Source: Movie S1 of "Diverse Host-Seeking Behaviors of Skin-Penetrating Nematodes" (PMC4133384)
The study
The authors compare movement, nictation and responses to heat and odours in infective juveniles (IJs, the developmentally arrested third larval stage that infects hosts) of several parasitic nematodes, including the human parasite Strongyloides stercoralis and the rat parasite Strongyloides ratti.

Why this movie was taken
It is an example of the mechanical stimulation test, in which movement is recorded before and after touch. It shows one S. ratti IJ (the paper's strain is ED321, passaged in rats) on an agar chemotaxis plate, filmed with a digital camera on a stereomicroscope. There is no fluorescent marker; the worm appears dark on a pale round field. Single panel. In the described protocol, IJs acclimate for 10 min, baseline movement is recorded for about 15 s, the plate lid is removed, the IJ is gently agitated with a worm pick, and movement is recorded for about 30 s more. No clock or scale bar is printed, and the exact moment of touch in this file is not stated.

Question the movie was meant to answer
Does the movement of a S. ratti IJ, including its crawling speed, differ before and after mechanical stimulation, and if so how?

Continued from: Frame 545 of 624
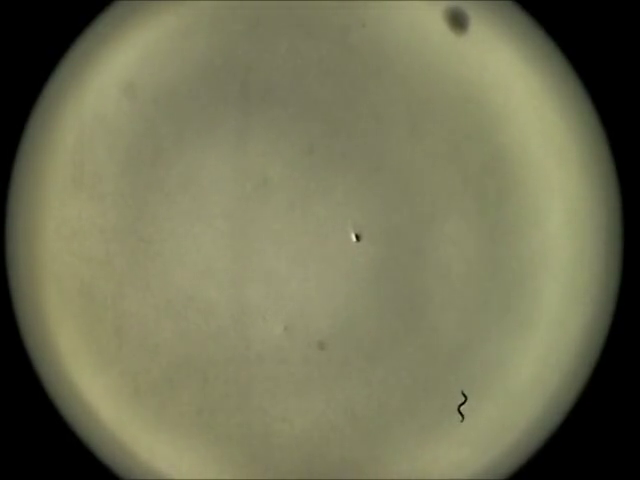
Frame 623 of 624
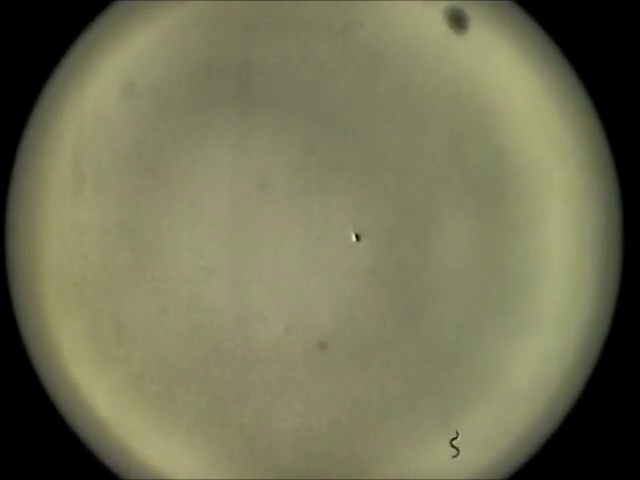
The larva is still crawling forward, but it has now slowed clearly, which strengthens the case that its post-touch excitation is fading. It advances about one body length, against a little over one and a half in the previous stretch and about two at its fastest, or roughly one and a half times the baseline speed. Its smallest gains come near the end, where speed is close to baseline. The side-to-side cycle lengthens further, to between 30 and 40 frames, most of the way back to its rate before touch.

The same end leads and the bends still alternate, with no reversal or coil. Late in the interval the front makes one especially deep swing and the body becomes more compressed by its bends, as it was at baseline. Wave rate and bend depth thus both drift back toward the slower, more sinuous crawl.

This example therefore shows a touch-associated tight turn, then a long but waning fast run that leaves the larva about six body lengths from the dented agar. Declining drive to the forward circuit is the likeliest explanation, although fatigue, agar differences or fading effects of lid removal remain possible.

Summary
A nematode crawls by contracting dorsal and ventral body-wall muscles alternately. Bends pass backward along the body and push against the agar's surface film. In *C. elegans*, touch neurons act on this motor circuit through command interneurons; a similar route is probable here but not visible.

The movie prints no clock, so times are frame numbers. The larva crawled spontaneously before touch, covering about three-quarters of a body length, with a side-to-side cycle of about 45 frames (frames 1–79). It made a sharp turn while the pick was still distant (79–129), uncoiled (129–167) and resumed slow crawling (167–203). The pick possibly met the tail at 203–209, very probably at 209–219, and pressed firmly at 219–227. The front curled tightly; after the pick lifted, the leading end crossed over the body and the rest threaded through the coil (about 233–267). The larva then ran forward with the same end leading, covering about two body lengths in each of 311–389 and 389–467, a little over one and a half in 467–545, and about one in 545–623. Its cycle shortened to about 20 frames, then lengthened to 30–40. Touch thus probably raised the motor circuit's rhythm, which then waned.

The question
The movie answers this partly. In this larva, movement did differ after mechanical stimulation: frames 219–267 show a tight omega-like turn that roughly reversed its heading, and 311–467 show crawling about 2.7 to 2.8 times faster than at baseline (1–79). Most of the gain came from a doubled wave rate, the rest from shallower bends that carried the larva farther per cycle. The run had no visible pause or reversal; speed was about one and a half times baseline over 545–623 and close to baseline at the end.

The direction and size of the change are clear for this animal, but its cause is less so. The images refresh evenly through the touch and the run, so the ratio should not reflect lost frames, although real time is not given. Lid removal, air movement or breath could have contributed. One animal cannot show what is typical of *S. ratti*. In the paper's companion movie, one *S. stercoralis* larva crawled faster than this one before touch and only about 1.2 times faster after it.

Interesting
First, the larva made a looping turn before any contact (79–129), starting before the pick came near. It may be spontaneous local search or a response to lid removal, air movement or breath. The turn is certain, its cause is not. Filming undisturbed larvae, then testing lid removal, clean airflow and carbon dioxide separately, would distinguish these.

Second, probable tail contact (209–219) produced no clear acceleration, whereas the firm press was followed by an omega-like turn and a run leading back past the touched spot. In *C. elegans*, touch-evoked omega turns also reverse the heading, but usually after backing away from a touch to the front [PMC3614513]. Here no reversal preceded it and the press fell on the rear and middle, so the turn may be a fixed motor pattern rather than one aimed away from the stimulus. I hold this weakly, because contact was partly hidden. Calibrated touches at head, middle and tail, with exit headings measured, would test it.

Third, the fast run outlasted the touch and then waned as the wave rate fell steadily (467–623). This resembles the arousal that *C. elegans* shows for a minute or two after mechanical stimulation, which needs FLP-20 neuropeptides from touch neurons [PMC6162336]. The decline is secure here, the mechanism a guess. Repeated touches would help separate fading arousal from fatigue, and disrupting the *S. ratti* counterpart of that peptide, if it has one, would test the mechanism.

